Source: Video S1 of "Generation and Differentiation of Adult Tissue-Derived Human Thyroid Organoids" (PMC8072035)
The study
The authors isolate cells from adult mouse and human thyroid gland tissue, grow them in a 3D culture system, and test their capacity for self-renewal and differentiation, in culture and after transplantation into hypothyroid mice.

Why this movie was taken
It accompanies the self-renewal assay, in which primary thyroid spheres are dissociated into single cells, replated in Matrigel and given defined thyroid gland medium; mouse cultures are assessed after about one week. This movie shows murine thyroid material only. It is a single greyscale panel that looks like transmitted light, with no fluorescent marker or colour code. Genotype, passage and medium version (with or without added Wnt and R-spondin1) are not stated for this movie, nor is it stated whether the object in view at the start is one cell or already a small cluster. Scale bar 200 µm. The printed clock (days, hours, minutes) runs from 0d 0h 0m to 5d 13h 0m; the frame interval is not stated.

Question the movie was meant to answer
What happens to dissociated mouse thyroid cells over several days in 3D culture, in size, shape and appearance, if anything?

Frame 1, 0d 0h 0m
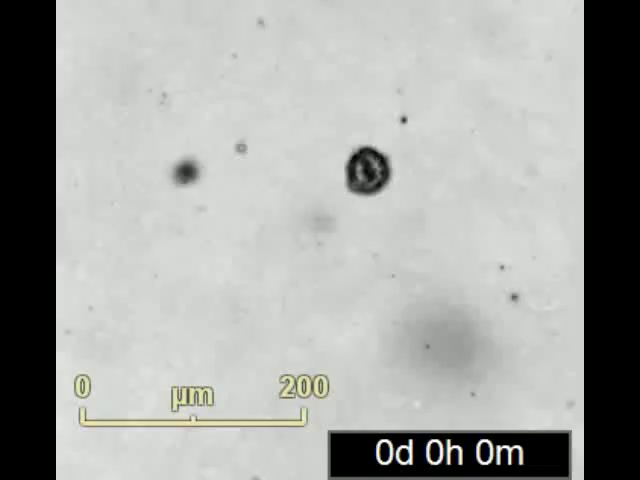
The thyroid's working unit is the follicle, a single-layered epithelium of thyrocytes around a colloid-filled lumen. Thyrocytes secrete thyroglobulin across their apical membrane into the lumen, where it is iodinated and stored, then take it back up to release thyroid hormone. Adult thyrocytes divide very rarely: the tissue is estimated to turn over on the order of ten years (PMC8713972). This assay strips mouse thyroid cells of their neighbours and embeds them in Matrigel, a laminin-rich matrix that can supply integrin-mediated survival and polarity cues, while the medium supplies growth signals. It asks whether any cell can re-enter the cycle and rebuild a multicellular structure, which would be evidence of self-renewal.

At the start, one compact, rounded body about 40 µm across sits in focus, well separated from other material. A dissociated thyrocyte usually measures 10–15 µm, so this is probably already a small cluster of several cells, although no cell borders can be resolved. Its smooth outline, with no protrusions into the gel, fits cells held together by adhesion and not migrating. The dark rim and mottled interior come from refraction in unlabelled cells, so they cannot establish a lumen. A smaller, out-of-focus body nearby could be another cell at a different depth, and a broad, diffuse shadow farther off is probably another body far out of focus. Viability and proliferation cannot yet be judged.

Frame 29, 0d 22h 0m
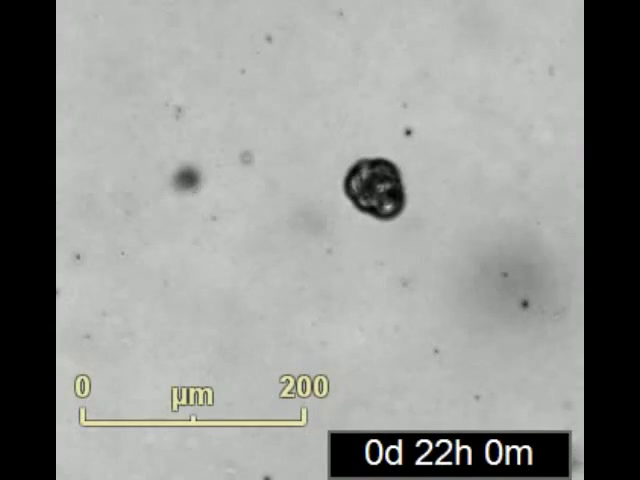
The cluster is alive and growing: over 22 h it enlarges at each step, from about 40 µm to 55-60 µm across, and its outline turns from nearly round to lobed. Its projected area rises roughly 1.7-fold. If depth scales with width, volume about doubles, which would fit about one round of division, although cell enlargement or fluid uptake could contribute and no mitosis is resolved at this sampling. The smaller out-of-focus neighbour stays about the same size, so a swelling of everything in the gel is unlikely.

Rounded bulges, probably individual cells or small groups, now show at the edge, which strengthens the earlier reading of a multicellular cluster. The bulges and internal texture change between time points, so the cells are probably shifting or the cluster is turning, while adhesion keeps them together and none crawls into the gel. The bright patches inside still cannot be called a lumen.

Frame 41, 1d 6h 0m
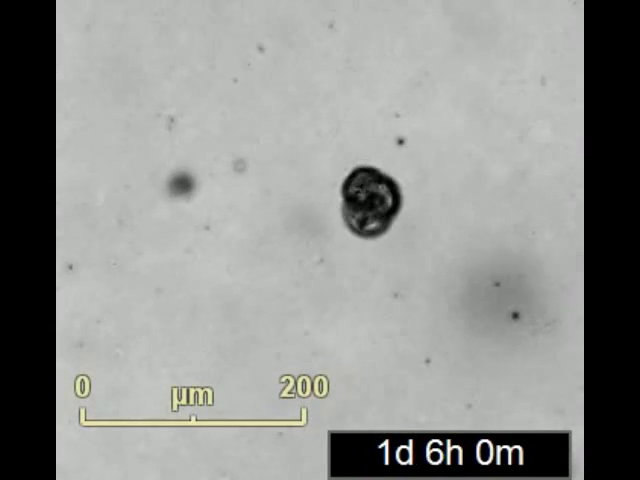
The cluster keeps growing as one cohesive body, but more slowly. Over 8 h it goes from about 61 by 52 µm to 66 by 55 µm along its own axes, so its projected area rises by only about 14%. Continued division is the likely driver, with cell growth or fluid uptake possibly contributing, but no mitosis is resolved. The long axis has also swung by roughly 30°, so most of the apparent lengthening in one direction is the cluster turning or its cells rearranging, and not elongation.

The cells have changed their arrangement: the small edge bulges have given way to broader, smoother lobes separated by a notch, with a curved dark band between them. Cells are probably sliding past one another or the whole cluster is rotating, as epithelial spheroids do in other Matrigel cultures; an 8 h gap cannot separate these. The paler lobe may be thinner or at another depth, and is not evidence of a lumen. Surrounding specks shift similarly, so the cluster's displacement is mostly drift, not migration. The smaller neighbour still shows no growth.

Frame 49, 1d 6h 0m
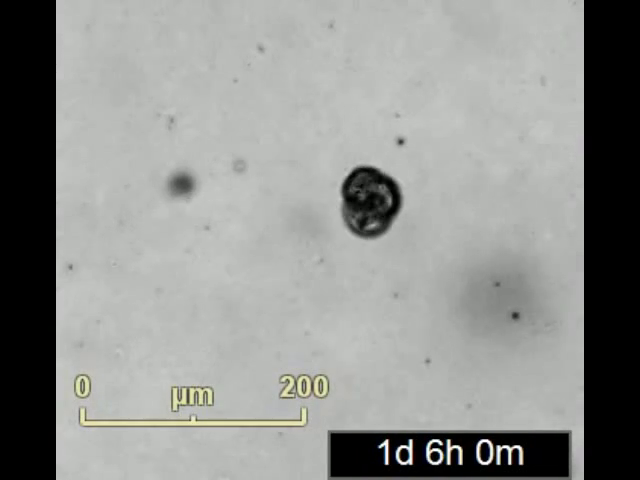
The thyroid cluster shows no change, because the printed clock still reads 1d 6h 0m: this is the same recorded moment held on screen, so no biological time has passed. The cells keep the same two broad lobes, notch and curved dark band, with the cluster still about 66 by 55 µm, and the smaller out-of-focus neighbour is likewise identical. This should not be read as a pause in growth, division or cell rearrangement. The near-perfect match does show that flicker between repeated images is far smaller than the enlargement and reshaping seen over the first 30 h, so those earlier changes were not display noise. It cannot help decide between division, cell enlargement and fluid uptake, or between rotation of the cluster and cells sliding past one another.

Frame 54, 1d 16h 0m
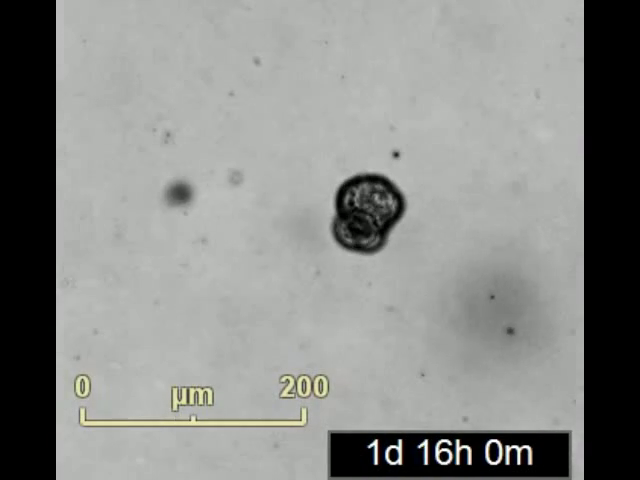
The cluster grows again, from about 54 by 66 µm to 66 by 72 µm in 10 h, so its projected area rises by about a third. The cells gain along both axes, which a simple turn explains poorly. No separate body joins, so the gain comes from within, most likely by continued division, although cell enlargement or fluid uptake remain possible and no mitosis is resolved.

The cells now form a larger lobe and a smaller one, with a deeper notch between them. Uneven growth or cell rearrangement could produce this, as could a turn that shows the two lobes side by side; adhesion still holds them together in one smooth outline.

The larger lobe's interior has become paler and more granular. Fluid accumulating between polarising cells is one possible cause, but thinning or a focus change would look similar, so a follicle lumen is not established. The neighbour still does not grow.

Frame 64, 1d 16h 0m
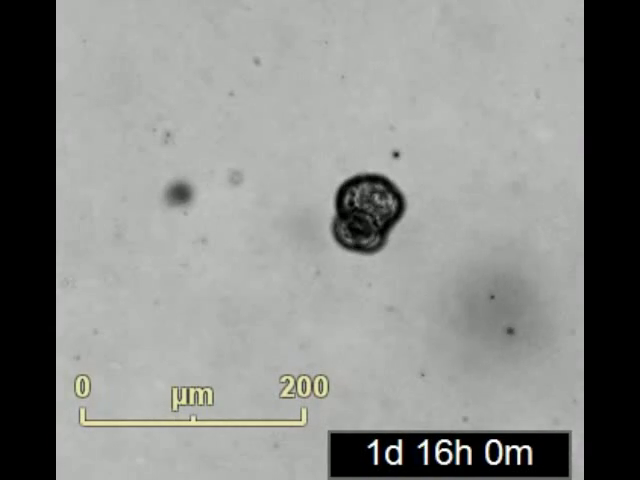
The thyroid cluster has had no time to change: the printed clock still reads 1d 16h 0m, so this is the same recorded moment held on screen. The cells keep the same larger and smaller lobes, the same notch and the same pale, granular interior, at about 66 by 72 µm, and the out-of-focus neighbour is identical too. As with the earlier held image, this is not a pause in growth or rearrangement.

The hold adds no evidence on whether division, cell enlargement or fluid uptake drives the growth, or on whether the paler interior is an early lumen. A lumen would become more likely if later time points showed a persistent, widening clear space bounded by a continuous layer of cells. A cluster that stayed dense as it grew would instead point to a largely solid sphere.

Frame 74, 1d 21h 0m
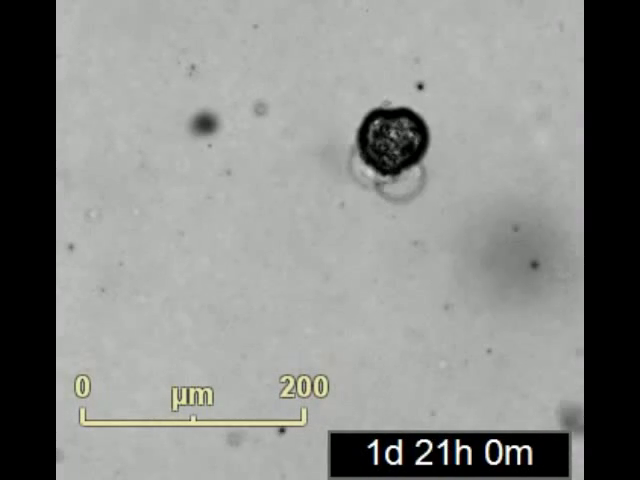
The cluster has partly lost its smaller lobe within 5 h. One dense, rounded body about 65 µm across remains, and at least two clear, thin-walled bulges now flank and overlap the place where the small lobe stood. The dense part covers about 10% less area than the whole cluster did before, the first loss in a so far steady gain, while the overall outline has expanded through the transparent bulges. Their low contrast suggests mostly fluid, and so rapid expansion points to fluid entry more than division.

One explanation is that some cells of the small lobe were injured, swelled and lost their contents, which would account for both the lost dense area and the position of the bulges. The larger bulge, about 40-45 µm wide, would be big for a single ballooning cell. Another is that epithelial cells are pumping ions and water into enclosed spaces, forming small cysts. Rotation could also have tucked the lobe behind the body, and rotation or a focus shift could have exposed bulges that were already there.

The paler interior of the larger lobe has not persisted, which weakens it as an early lumen. The cluster moved with the surrounding specks, so it drifted and did not migrate; the neighbour remains about the same size.

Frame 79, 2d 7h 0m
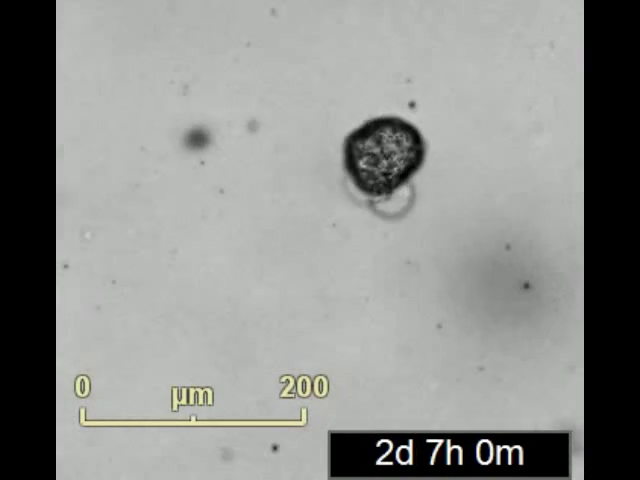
The dense part of the cluster is growing again while its clear bulges have stalled. Over 10 h the body widens from about 64 to 71 µm on average, so its projected area rises by roughly 25%. Part of this only makes up for the earlier loss: the dense area is just 10% above that of the two-lobed cluster at 1d 16h. The cells stay packed and mottled and nothing joins from outside, so division is the likely driver, although cell enlargement remains possible and no mitosis is resolved.

The larger bulge persists on the same side at about 42 µm wide, no bigger than before, and the smaller one is now more hidden behind the enlarging body. Cysts under continuous fluid pumping should have kept swelling, so that explanation weakens. The bulges could be stalled cysts or swollen remnants of a few injured cells. If cells were injured, the damage has not stopped the rest of the cluster growing. The bulges barely move relative to nearby specks, so they may be anchored in the gel, and their steadiness cannot show whether the body beside them turns. No central lumen is evident, and the neighbour still does not grow.

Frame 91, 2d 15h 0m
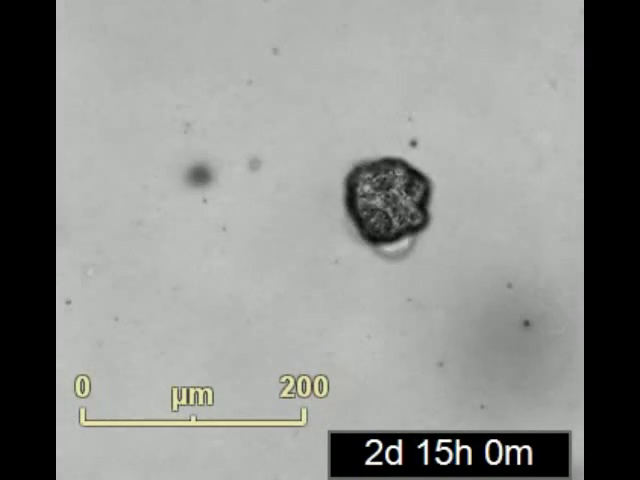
The cluster keeps growing while its surface folds into lobes again. In 8 h the dense body widens from about 71 to 79 µm on average, a gain in projected area of roughly 20-25%, and nothing joins it from outside. Continued division remains the likely driver, though enlargement or turning could contribute and no mitosis is resolved.

The cells have rearranged: the smooth outline now carries rounded lobes with a distinct notch on one side, and rounded subunits about 20-25 µm wide show inside. These are probably small groups of cells growing unevenly or packing locally, but a focus change could also make them clearer. They could be early buds or follicle-like units, but none shows a clear lumen.

The larger clear bulge protrudes less, mainly because the body has advanced about 10 µm over it: its outer edge moves only a few micrometres relative to nearby specks. This further disfavours actively swelling cysts, and fits passive remnants or stalled cysts. The neighbour still does not grow.

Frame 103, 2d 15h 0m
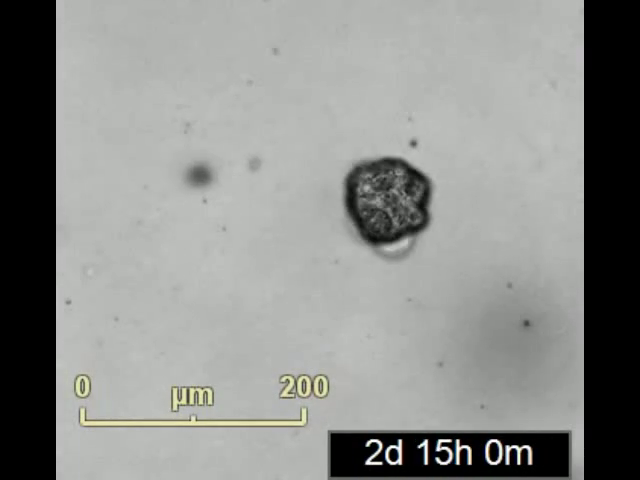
The thyroid cluster has had no time to change: the printed clock still reads 2d 15h 0m, so this is the same recorded moment held on screen, not a pause in growth. The cells keep the same lobed outline, about 79 by 77 µm, with the same notch, and the clear bulge and the out-of-focus neighbour are also unchanged.

The rounded subunits inside the cluster look the same in every repeat, so they are not display flicker, but a single focal plane cannot show whether they are single large cells, small cell groups or early follicle-like units. If they are units of growing epithelium, they should persist and enlarge, or bulge outward as the cluster grows. If they only reflect focus or the momentary packing of cells, they should blur or reshuffle at the next recorded time. The hold adds nothing on division versus cell enlargement.

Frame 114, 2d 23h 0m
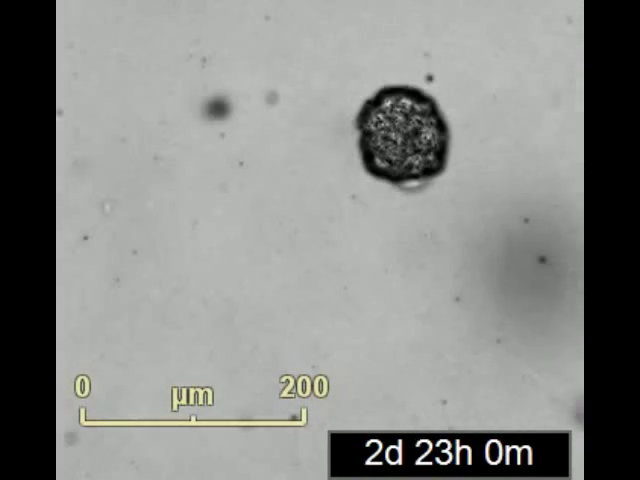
The cluster keeps growing and rounds up, losing most of its lobes. Over 8 h the dense body goes from about 79 by 77 µm to 90 by 84 µm, a gain in projected area of roughly 20-25%. Nothing joins it, so continued division remains the likely driver, though no mitosis is resolved. The earlier notch has filled in, probably because cells grew or moved into it while adhesion minimised the exposed surface; a turn could also have hidden it. A small new notch shows on the flank facing the small neighbour, so the surface is still being reshaped.

The rounded internal subunits have largely given way to a finer, evenly mottled texture. They neither enlarged nor budded, which favours temporary packing or focus over stable follicle-like units. With no persistent clear centre, the cluster still looks more like a solid sphere than a follicle.

The clear bulge is now a thin cap, because the body has advanced about 5 µm over it while the cap's outer edge stays in place relative to nearby specks. This again fits an inert remnant or stalled cyst. The small neighbour still does not grow.

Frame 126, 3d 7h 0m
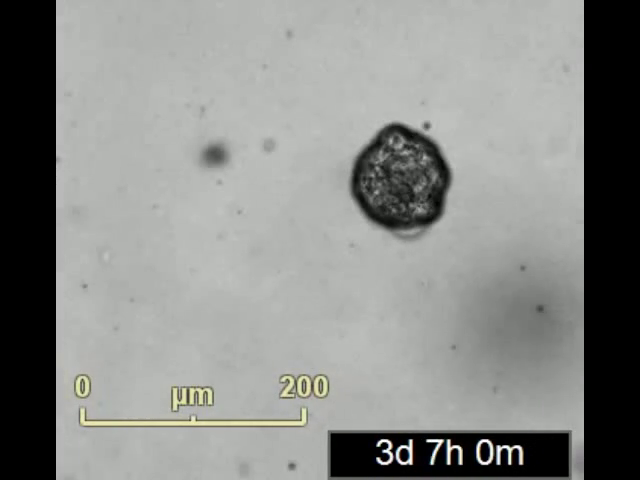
The cluster gains area at its slowest growing step so far, and unevenly. Over 8 h the dense body goes from about 87 to 91 µm in mean width, a gain in projected area of only about 10%. Nothing joins it, so division remains the likely driver, though no mitosis is resolved; one slow step could reflect slower proliferation, growth in depth or a turn that shows a narrower side. Judged against nearby specks, cells on the side opposite the clear cap push outward by about 9 µm into a blunt lobe, while the cap side holds or draws back slightly. This lobe could reflect local division, cells rearranging or an early bud; a turn could also bring it into view.

Inside the lobe sits a pale, rounded unit about 14 µm wide, the size of a single cell, although a small vesicle or cavity would look similar. The centre stays dense, so no follicle lumen is evident.

The clear cap's outer edge again holds its position, as an inert remnant or stalled cyst would. The small neighbour still does not grow.

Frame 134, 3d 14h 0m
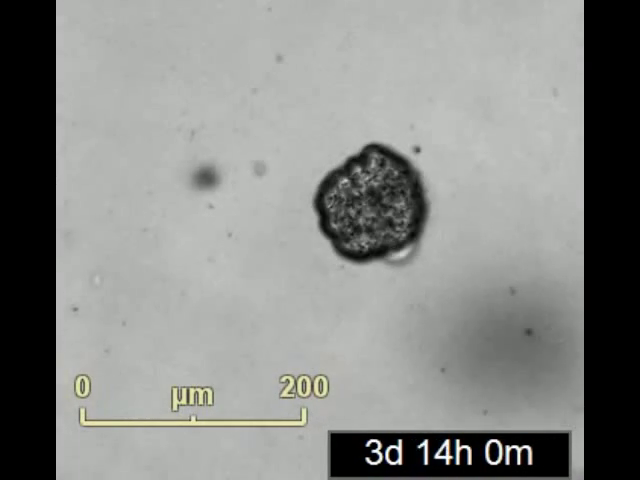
The cluster keeps growing and shifts within the gel. In 7 h the dense body reaches about 107 by 102 µm, and its projected area rises by roughly 20-25%, a return to faster growth. Nothing joins it, so division remains the likely driver, with enlargement or flattening possible.

Judged against nearby specks, one flank advances about 25 µm while the opposite flank recedes about 12 µm, so growth alone cannot explain the change. The cells have rearranged, or the cluster has turned or slid as a unit. The advancing flank is scalloped with small bumps 10-20 µm wide, probably individual cells or small groups; none crawls out. The pale unit is no longer distinct and the centre stays dense, so no lumen is evident.

The clear cap barely moves relative to the specks while the body shifts past it, which favours a passive remnant held in the gel. The broad shadow on the far side has darkened and widened since the start, so the out-of-focus body there is probably growing too. The small neighbour still does not grow.

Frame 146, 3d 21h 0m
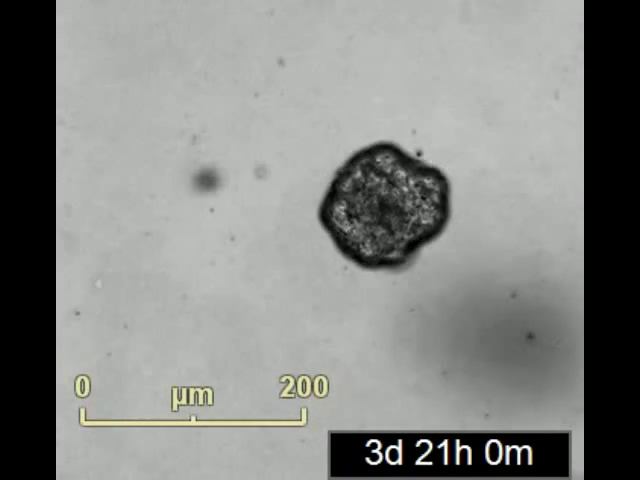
The cluster keeps growing, now mainly by pushing out one broad lobe. In 7 h the dense body goes from about 107 by 102 µm to 117 by 113 µm, so its projected area rises by roughly 20%. Nothing joins it, so continued division remains the likely driver, with cell enlargement or turning possible and no mitosis resolved.

Judged against nearby specks, the flank beside the clear cap advances about 18 µm as a lobe some 60 µm wide, while the opposite flank recedes a few micrometres and loses its scallops. The lobe is too broad to be one cell, so a group of cells probably rearranged or grew there, or rotation brought it into view.

The interior is now darkest centrally with paler patches toward the edge, as expected of a thick, solid sphere and not of a clear, fluid-filled lumen. The clear cap is reduced to a faint crescent as the body covers it, again fitting a passive remnant. The small neighbour still does not grow.

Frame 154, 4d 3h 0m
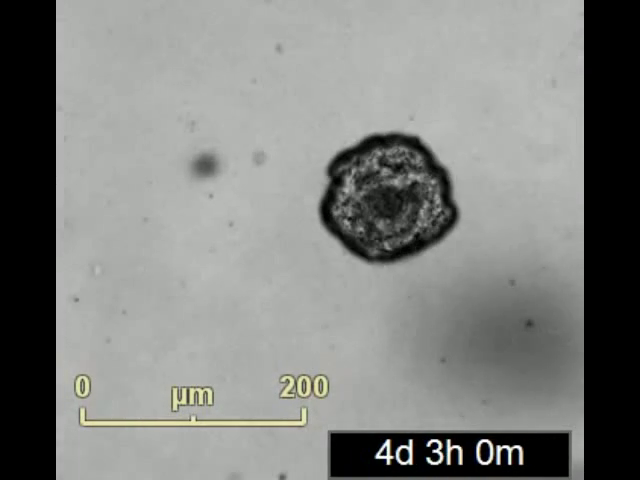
The cluster keeps growing, but more slowly, and its lobes have changed again. In 6 h the dense body goes from about 117 by 113 µm to 126 by 118 µm, a gain in projected area of roughly 10-15%. Nothing joins it, so division remains the likely driver, though no mitosis is resolved.

Judged against nearby specks, the flank nearest the clear cap advances about 8-10 µm while the opposite side stays put or recedes slightly. The broad lobe has merged into the outline as the notch beside it filled in, while a sharp new notch has opened on the far side. Such short-lived lobes favour shifting cells or rotation over stable buds.

The interior now looks roughly concentric: a dark centre, about 50 µm wide, within a paler, granular zone. A thicker, densely packed middle is the simplest explanation; dying cells or a debris-filled cavity could look alike, and there is no clear lumen. The clear cap is no longer visible, apparently covered by the body. The small neighbour still does not grow.

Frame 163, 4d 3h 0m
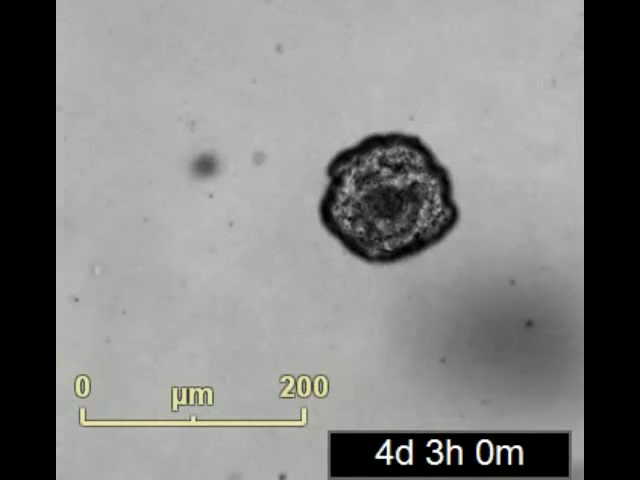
The thyroid cluster has had no time to change: the printed clock still reads 4d 3h 0m, so this is the same recorded moment held on screen, not a pause in growth. The cells keep the same outline, about 126 by 118 µm, with the same far-side notch, and the dark centre and small neighbour are also unchanged.

The total gain so far does bear on the cause. Projected area has risen about 8.4-fold, which is roughly a 24-fold rise in volume if depth scales with width, or about four and a half doublings in 99 h, some 22 h each. Cell enlargement alone could hardly supply that, and a mainly fluid-driven expansion should have left a clear cavity in this dense body. Repeated division is therefore strongly favoured, though still not seen directly.

The hold cannot show whether the dark centre is packed living cells, dying cells or debris.

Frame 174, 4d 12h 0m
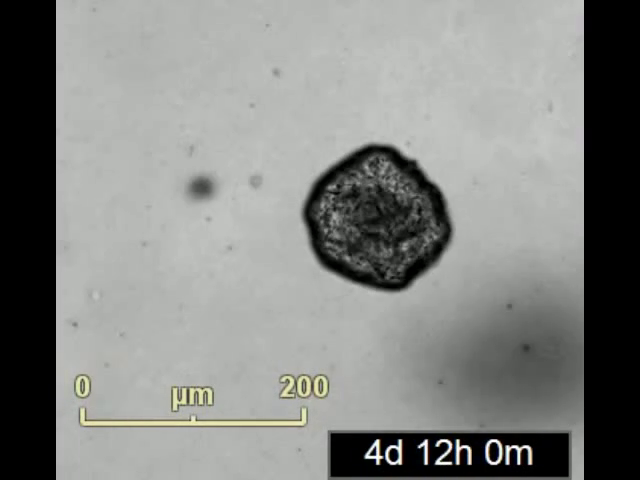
The cluster keeps growing at close to its recent pace. Over 9 h the dense body goes from about 126 by 118 µm to 134 by 132 µm, a gain in projected area of roughly 18%. If depth scales with width, volume would double in about 25 h, not far from the 22 h average, so the thick core is not yet clearly limiting growth. Nothing joins the cluster, and continued division remains the best explanation.

Judged against nearby specks, the notched flank facing the small neighbour advances about 12 µm, while the opposite flank recedes slightly. The notch disappears, leaving a smoother outline with blunt corners. Local growth and cell rearrangement could do this, as could rotation; the notch's brief life again argues against a stable bud.

The dark centre has become broader and irregular, and its concentric pattern is lost. This weakens the idea of a fixed debris-filled cavity and fits shifting, densely packed cells, though turning or focus could contribute. No lumen is evident, and the neighbour still does not grow.

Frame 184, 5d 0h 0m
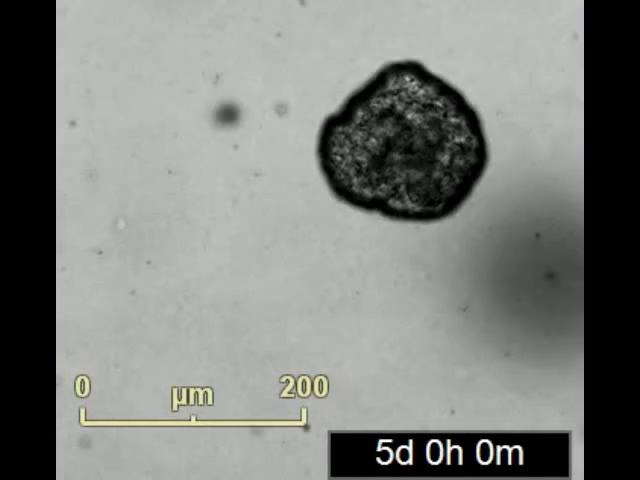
The cluster keeps growing, and this time it expands on several sides at once. Over 12 h the dense body goes from about 134 by 132 µm to 155 by 146 µm, a gain in projected area of roughly 25%. If depth scales with width, volume would double in about 24 h, so growth is at most slightly slower than the 22 h average. Nothing joins the cluster, and repeated division remains the best explanation.

Judged against nearby specks, three flanks advance about 9-11 µm while the fourth barely moves. Such broad outward growth needs less rotation or sliding to explain it than earlier steps did. Shallow notches now separate blunt lobes, probably through uneven growth or cell rearrangement.

The interior has darkened, as a thicker mass of cells would. Near the slow flank, a pale curved line borders a dark, rounded region about 30-35 µm wide, perhaps a cell group, a fold or an early follicle-like unit. No clear lumen is evident, and the small neighbour still does not grow.

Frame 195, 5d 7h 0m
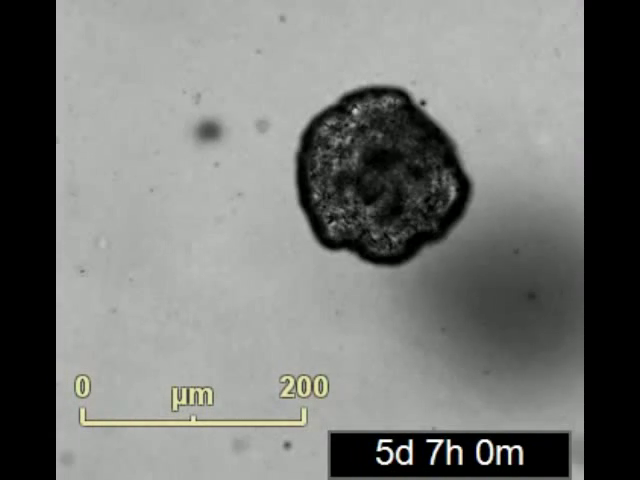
The cluster keeps growing, but the gain is concentrated on one flank. Over 7 h the dense body goes from about 152 by 145 µm to 158 by 163 µm, so its projected area rises by roughly 15-20%. If depth scales with width, volume would double in about 21 h, so growth shows no slowing. Nothing joins it, and repeated division remains the best explanation.

Judged against nearby specks, the previously slow flank advances about 25 µm, the opposite flank recedes about 6 µm, and the other two barely move. Rotation or sliding therefore probably accompanies growth again. The advancing cells form a blunt lobe about 60 µm wide between two notches: too broad for one cell, and possibly a bud, though earlier lobes did not last.

The curved line and its rounded region are no longer recognisable, weakening the idea of an early follicle-like unit there. Dark, irregular patches occupy the middle, with no clear lumen. The small neighbour still does not grow.

